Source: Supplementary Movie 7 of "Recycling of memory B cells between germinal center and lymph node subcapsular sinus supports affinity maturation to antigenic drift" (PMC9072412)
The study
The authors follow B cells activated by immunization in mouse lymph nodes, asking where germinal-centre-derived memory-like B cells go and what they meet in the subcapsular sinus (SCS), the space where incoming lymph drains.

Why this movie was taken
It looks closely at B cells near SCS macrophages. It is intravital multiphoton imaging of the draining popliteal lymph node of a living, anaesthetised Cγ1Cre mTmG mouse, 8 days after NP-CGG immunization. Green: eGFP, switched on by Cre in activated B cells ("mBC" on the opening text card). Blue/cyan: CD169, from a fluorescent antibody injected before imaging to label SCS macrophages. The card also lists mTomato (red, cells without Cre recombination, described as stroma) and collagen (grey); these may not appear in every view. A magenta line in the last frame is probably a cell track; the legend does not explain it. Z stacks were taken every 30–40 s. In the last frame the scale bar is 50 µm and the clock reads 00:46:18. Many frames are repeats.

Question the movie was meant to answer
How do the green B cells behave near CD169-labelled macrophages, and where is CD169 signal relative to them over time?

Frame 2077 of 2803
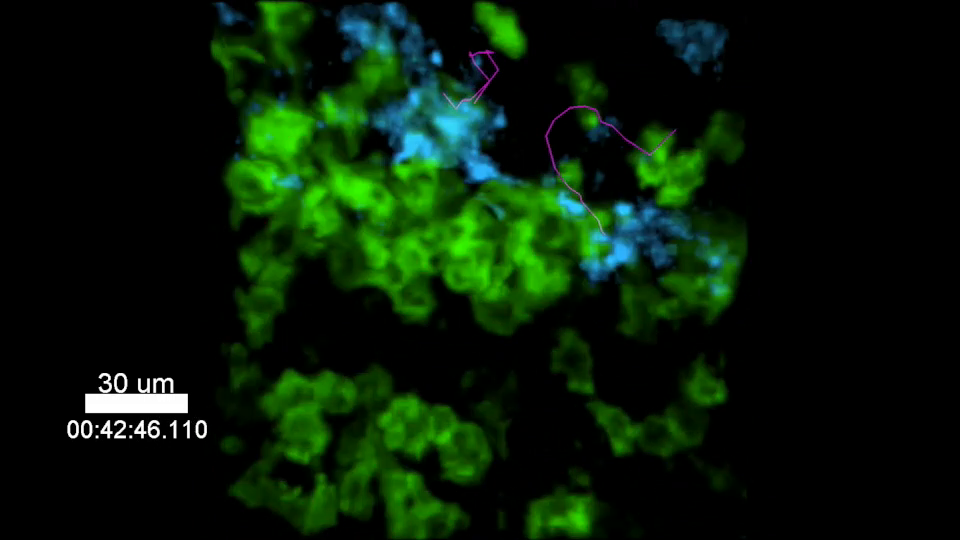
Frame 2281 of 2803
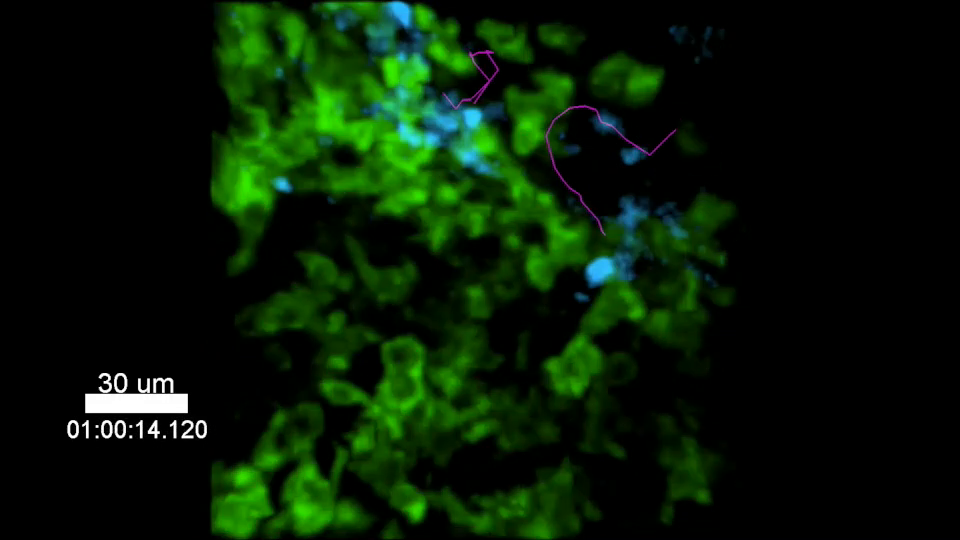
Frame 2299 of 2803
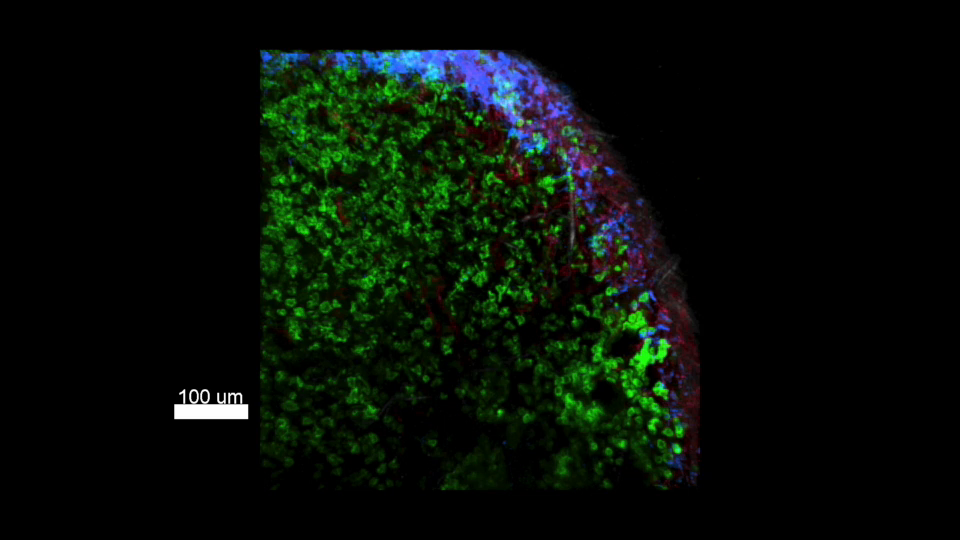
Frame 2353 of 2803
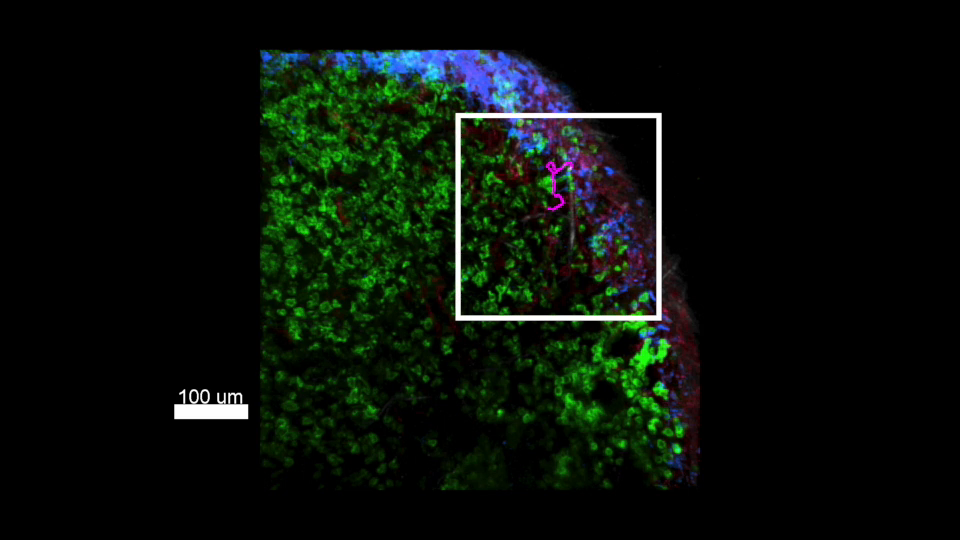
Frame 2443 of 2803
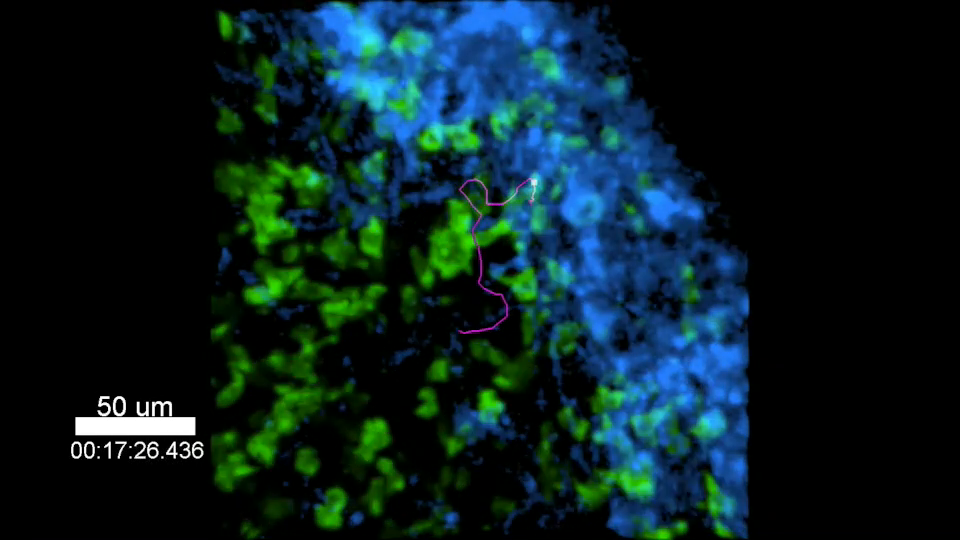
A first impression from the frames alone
CD169 cargo trails a B cell both before and after its U-turn. Seen: at frame 2148 the tracked cell is at the outer bend and the bright CD169 piece lies between it and the macrophage mass, so behind it on the way out. At frame 2228 the cell is back near the mass and the piece lies on the outer side, so again behind it. Inference: the piece keeps to the cell's rear when direction reverses. That argues against overlap in depth and against a simple elastic macrophage tether, which should stay on the macrophage side. It suggests attachment to a mobile uropod, or cargo swept rearward by membrane flow. A separate unlabelled carrier following this cell could look the same.

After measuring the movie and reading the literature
Macrophage speck travels with B cell, rarely behind
In one tracked B cell, a bright speck of macrophage-marker material stays within about 9 micrometres while the cell loops out and back, but it is clearly behind the cell at only 4 of 12 time points and is ahead or beside it through the turn.

Three tests this idea needs could not be run: depth, a marker of the cell rear, and the red channel at this spot, because the companion movie of the same node is cropped short of it. What follows concerns one cell seen in projection.

The reader proposed that macrophage-derived (CD169+) material stays behind a B cell before and after it turns round. The two frames cited are described correctly, and the piece does travel with the cell: it is within 8.6 µm of the authors' track marker at 13 of 13 stacks and makes its own loop. The claim that it keeps to the rear fails. It is more than 120 degrees from the direction of motion at 4 of 12 stacks, or 3 of 11 by an automatic detector. On the way out it is almost directly behind (169, 167 degrees); through the bend it is ahead or beside (41-63 degrees, five stacks); on the return it is first lateral and rearward only at the last two, the final one placed by hand. 'Left of the cell' describes it better than 'behind'.

The argument against a macrophage tether is weakened too. On a straight line to the mass the signal falls to zero in 7 of 13 stacks, but by some route a faint link remains at 25-40 of 255. In a crowded projection this may be unrelated signal; it cannot be dismissed.

Among five tracks measured in this movie, the piece is mostly rearward in three and not in two. The clearest, on the sinus floor, trails before and after a sharp turn. All were chosen by the authors, so they give no frequency.

The film is joined at frame 2131: the stack interval changes and image correlation drops. The track starts on the first frame after the join, so this sequence does not show the cell taking the piece. Green cells merge on the return, so the cell's outline and identity rest on the marker.

The most likely account, about 60%, is cargo on or in the B cell whose position shifts as the cell turns. That is inference. Uropod attachment, membrane flow and uptake are untested.

The source paper's legend already places CD169+ material at the trailing edge, and its arrow marks this cell. Fig. 5c shows a different cell, and Suppl. Fig. 7 shows contact only. Gray and colleagues described lymphocytes bearing CD169+ blebs but did not see migrating cells acquire them. What remains new is a small correction from one cell: the trailing position is not held through the turn.

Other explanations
1. A neighbouring CD169-bearing cell or fragment moving beside this B cell, about 20%. For: the piece favours one image side over the rear (0.71 vs 0.38); crowded cells. Against: marker and piece loop together. Deciding test (red channel) not available.
2. Macrophage process or tether, about 10%. For: joined at start and end; faint link at 25-40 of 255 in mid-loop by some route. Against: straight-line gap in 7 of 13 stacks; the piece lies further out than the marker around 51:54-52:30.
3. Depth overlap or tracking switch, about 10%. For: 8.7 µm marker step 2221 to 2226 where green outlines merge. Against: close spacing at all 13 stacks.
4. Two different pieces on the two legs: unlikely; followed stack by stack, largest step 6.8 µm.
5. Drift: within the loop the whole-frame shift is at most 0.6 px, so it does not make the loop.

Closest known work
Nearest opened: PMC9072412 (source; opened). Same: CD169+ material at the trailing edge, same cell arrowed. Left as new: only that in this cell the position is not held through the turn (4 of 12 rearward).
PMC3365896 (Gray 2012; opened in passages). Same: lymphocytes bearing CD169+ macrophage blebs. Differs: enriched on innate-like lymphocytes; their two-photon imaging saw no acquisition by migrating lymphocytes and they favour acquisition during preparation.
PMC2707268 (recalled id for the immune-complex relay work; not in the open collection, unread); the reviewer describes that work as B cells carrying antigen from SCS cells.
PMC2965768 (abstract opening only): HIV-1 Gag gathers at T cell uropods; a loose analogy.
Ten searches gave nothing closer; papers outside the open collection were not searchable.

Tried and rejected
Drift (at most 0.6 px). Held frames mistaken for a dwell. A constant lag of the piece behind the marker path: lag 1 hardly better than lag 0, 5.5 vs 5.7 µm. A red carrier cell, via Movie 2: registered (r about 0.72) but site outside the crop. Cell outline after removing CD169 bleed-through: cells merge. Full separation from the mass: holds on the straight line, not by every route. Automatic piece detector: picks background in some frames (1441-1456, 766-771), so per-track fractions are approximate.

